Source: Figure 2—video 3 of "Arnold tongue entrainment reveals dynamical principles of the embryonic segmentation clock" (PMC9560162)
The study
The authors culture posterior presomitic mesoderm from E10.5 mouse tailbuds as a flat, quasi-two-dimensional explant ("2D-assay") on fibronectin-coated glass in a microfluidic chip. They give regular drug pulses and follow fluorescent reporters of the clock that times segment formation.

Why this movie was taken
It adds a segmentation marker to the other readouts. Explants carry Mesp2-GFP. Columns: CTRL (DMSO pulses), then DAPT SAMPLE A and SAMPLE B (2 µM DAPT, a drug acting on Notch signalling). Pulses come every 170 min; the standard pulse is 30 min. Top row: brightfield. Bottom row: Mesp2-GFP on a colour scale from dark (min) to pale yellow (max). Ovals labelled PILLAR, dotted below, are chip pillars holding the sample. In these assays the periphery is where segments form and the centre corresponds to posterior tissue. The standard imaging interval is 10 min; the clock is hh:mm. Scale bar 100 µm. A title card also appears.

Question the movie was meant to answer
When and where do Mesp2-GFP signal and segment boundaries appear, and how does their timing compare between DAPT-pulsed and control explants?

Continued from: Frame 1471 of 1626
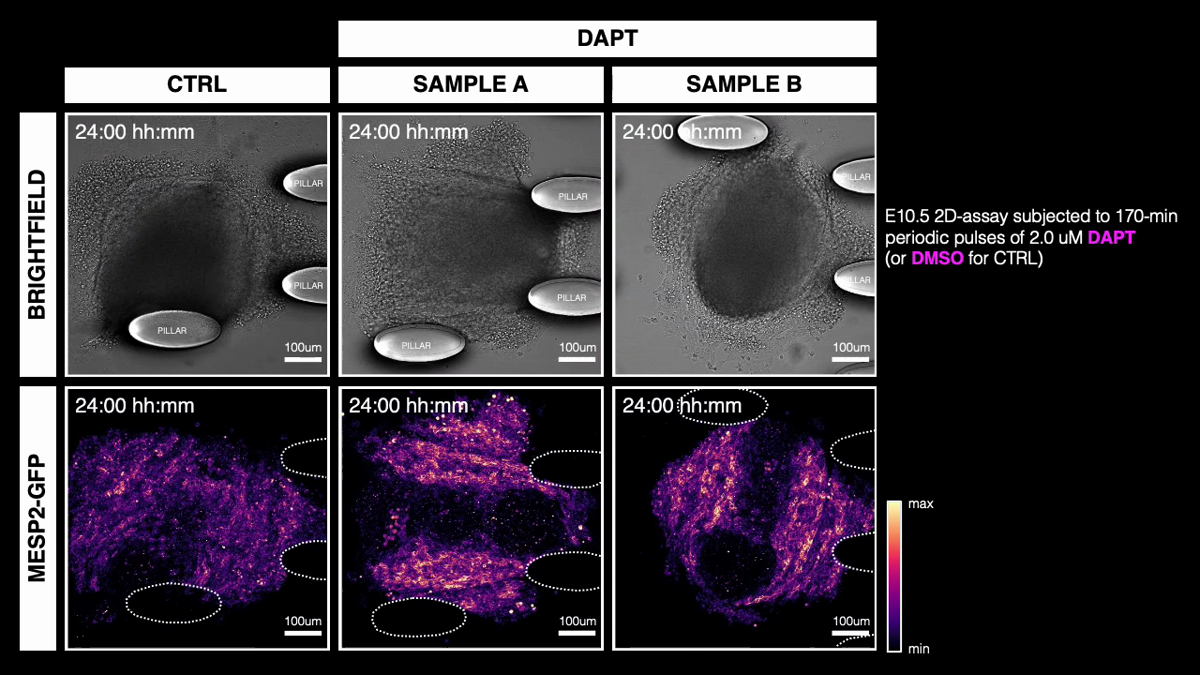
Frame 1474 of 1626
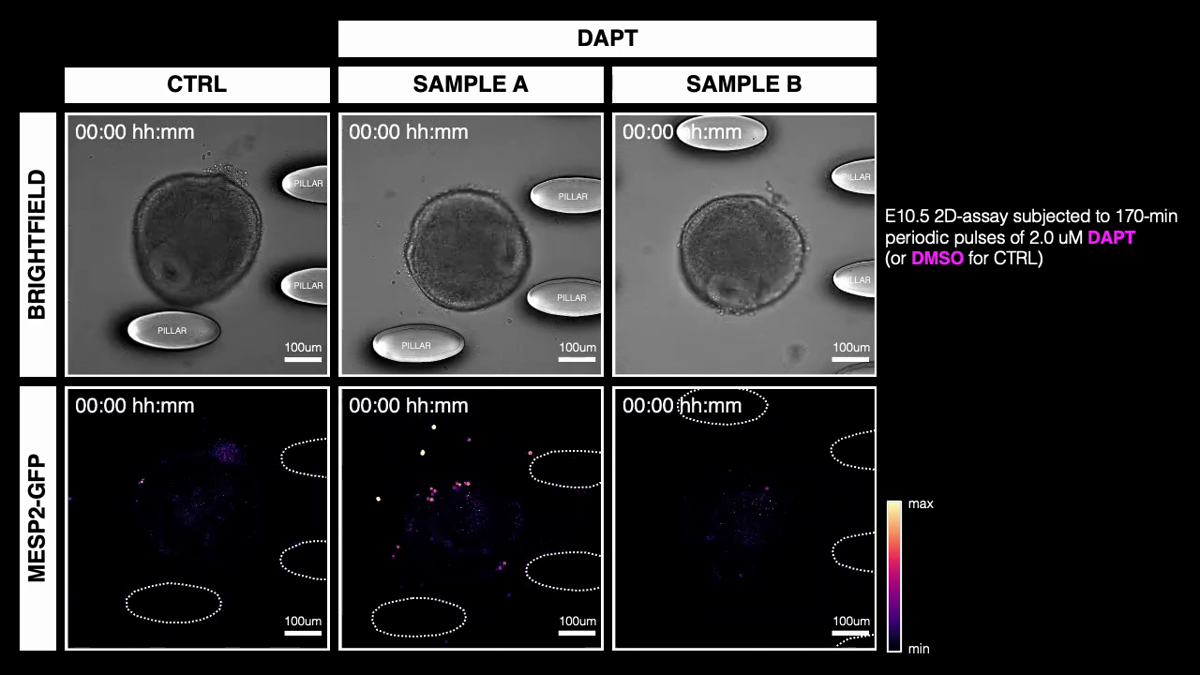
The explants have not de-differentiated: the clock passes from 24:00 to 00:00, so the recording has returned to its start and adds no replicate.

The paired endpoints do help with one question, whether Mesp2-negative regions are truly non-expressing or just too thick to show GFP. In Sample B, the inner parts of both Mesp2-positive flanks overlap the thick, dark mass in brightfield, while the round core within that mass stays negative. In Sample A, the negative tract is comparatively translucent at 24:00 yet still lacks band-level reporter. Thickness alone therefore does not explain these gaps, which supports real differences in cell identity or maturity: probably axial or gut epithelium, perhaps with some immature PSM. The control is less certain, because its negative patch lies in its darkest tissue beside the pillar, where GFP could be partly masked.

All three explants end with concentric furrows in peripheral tissue that was smooth at 00:00. They probably include segment boundaries, but two endpoints cannot time them.

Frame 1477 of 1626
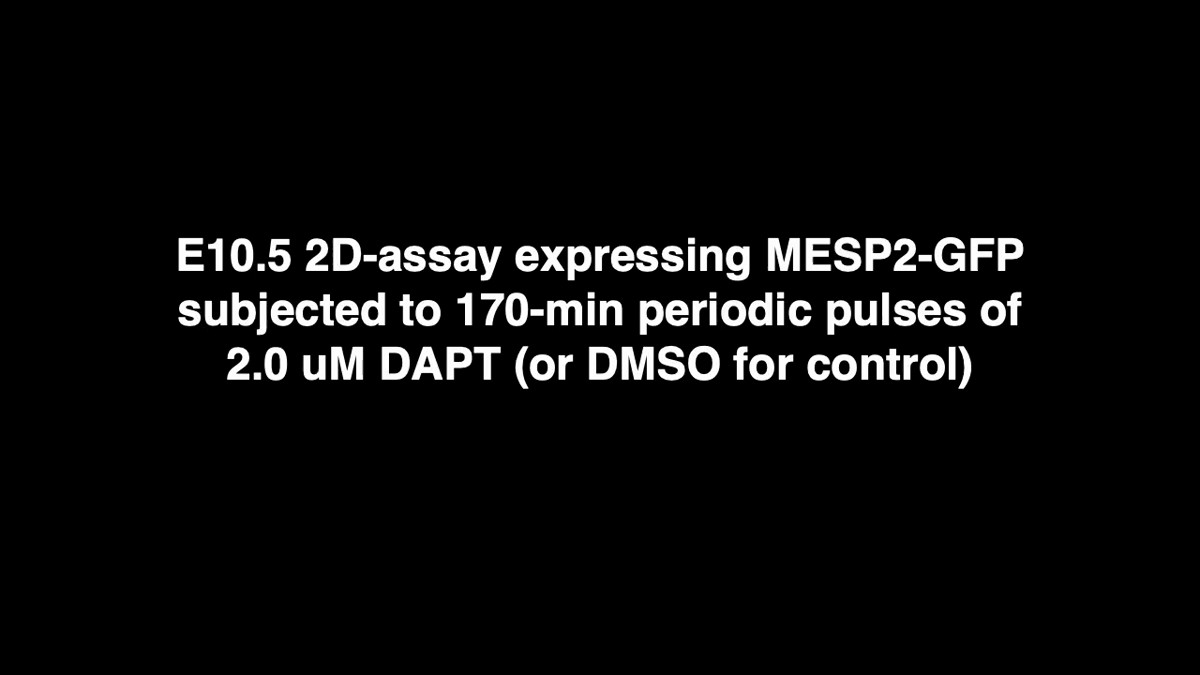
No tissue is visible now, so this interval says nothing new about the PSM; a title card follows the return to 00:00.

The card restates the comparison: DMSO for the control, 2 µM DAPT for the other explants, both every 170 min. Because the control is pulsed too, flow changes or vehicle alone are unlikely to explain the DAPT lag or its longer rhythm.

What the single 24 h recording supports is that PSM cells mature from the flanks inward in all three explants, switching on Mesp2 in steps. The steps recur about every 145 min in the control, starting near 10:30, and about every 168–185 min with DAPT, starting near 13:20. DAPT steps stay close to the pulses while the control's drift past them, which suggests that DAPT pulses, not DMSO, pace the clock. Furrows that are probably segment boundaries appear first in the control, at about 17:10–17:50, and later with DAPT. With one control, two DAPT explants and four DAPT steps each, this fits entrainment but does not prove it.

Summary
Presomitic mesoderm (PSM) cells carry a Notch/Wnt/FGF clock. As they mature, probably because FGF and Wnt fall, they switch on Mesp2, which is timed by Notch and placed by Tbx6 [PMC5953544] and prefigures segments. The movie shows one 24 h recording, replayed twice. Pulses are marked every 170 min from 02:20.

From 00:00 to about 09:00, three compact explants attached and spread, with no organised Mesp2-GFP. Mesp2 then came on in discrete steps, on both flanks together, each step more central than the last. GFP rose fastest in the control at about 10:30, 12:55, 15:15, 17:35 and, weakly, 20:00. In the DAPT explants it did so at about 13:20, 16:15, 19:15 and 22:35 (Sample A) and 13:25, 16:00, 18:50 and 21:55 (Sample B).

Older tissue kept its reporter, so the bands look continuous although induction is not. New cells probably induced Mesp2 in place rather than flowing inward. Concentric furrows, probably segment boundaries, later cut the peripheral tissue. By 24:00 control reporter had faded, while DAPT bands stayed bright and split into strips.

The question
Largely answered for Mesp2, partly for boundaries. Mesp2-GFP appears first in peripheral PSM on two flanks, then progressively inward. It starts near 10:00–10:30 in the control and 13:20 with DAPT (frames 412, 853 and 1294 show 14:10), and pulsed DAPT does not block it.

The rhythm differs: steps recur about every 145 min in the control, but about every 180–185 min in Sample A and 168 min in Sample B, near the 170-min pulses. DAPT steps stay within about 30 min of a pulse's start, whereas the control's slip about 25–30 min earlier each cycle. This fits DAPT entraining the clock and DMSO not doing so. PSM explants have been entrained by pulses of Notch and Wnt modulators in other work [PMC8048467]. One control, two treated explants and four DAPT steps each support entrainment without proving it.

Segment-like furrows appear at about 17:10–17:50 in the control, 19:00–19:40 in Sample A and 21:50–22:40 in Sample B. They follow Mesp2 onset by hours. Too few can be dated sharply to measure their rhythm, and pillars may fold tissue.

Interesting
1. A rounded, sharply edged region stays Mesp2-negative in Sample B, and a negative tract separates Sample A's bands. These may be axial or gut epithelium organising left and right PSM. Moderately sure, because oval structures lie nearby at 00:00 and the same study's LuVeLu explants contain a similar reporter-free oval. Stain for Sox2, T, Foxa2 and Tbx6, or track labelled cells.

2. The three-hour DAPT lag may come largely from a slower clock, since each longer cycle adds to the delay. In the companion LuVeLu movie the DAPT explant likewise cycles more slowly than its control (about 168 against 142 min) and falls more than a cycle behind by about 19 h. A missed early Mesp2 cycle is the alternative. Moderate to low confidence. Image a clock reporter with Mesp2 in many explants, and vary pulse period and phase.

3. DAPT induction peaks slightly before or at each pulse, not after it, so a pulse does not simply trigger the next step. It may set the phase of the following cycle. Low confidence, because GFP maturation delays the readout. Measure nascent Mesp2 transcripts around single pulses.

4. Furrows match gaps in Sample A's Mesp2 band but converge on a pillar. They could be segment borders or folds between anchors. Moderate confidence in borders. Repeat without pillars and stain for Uncx, Tbx18, EphA4 and fibronectin.

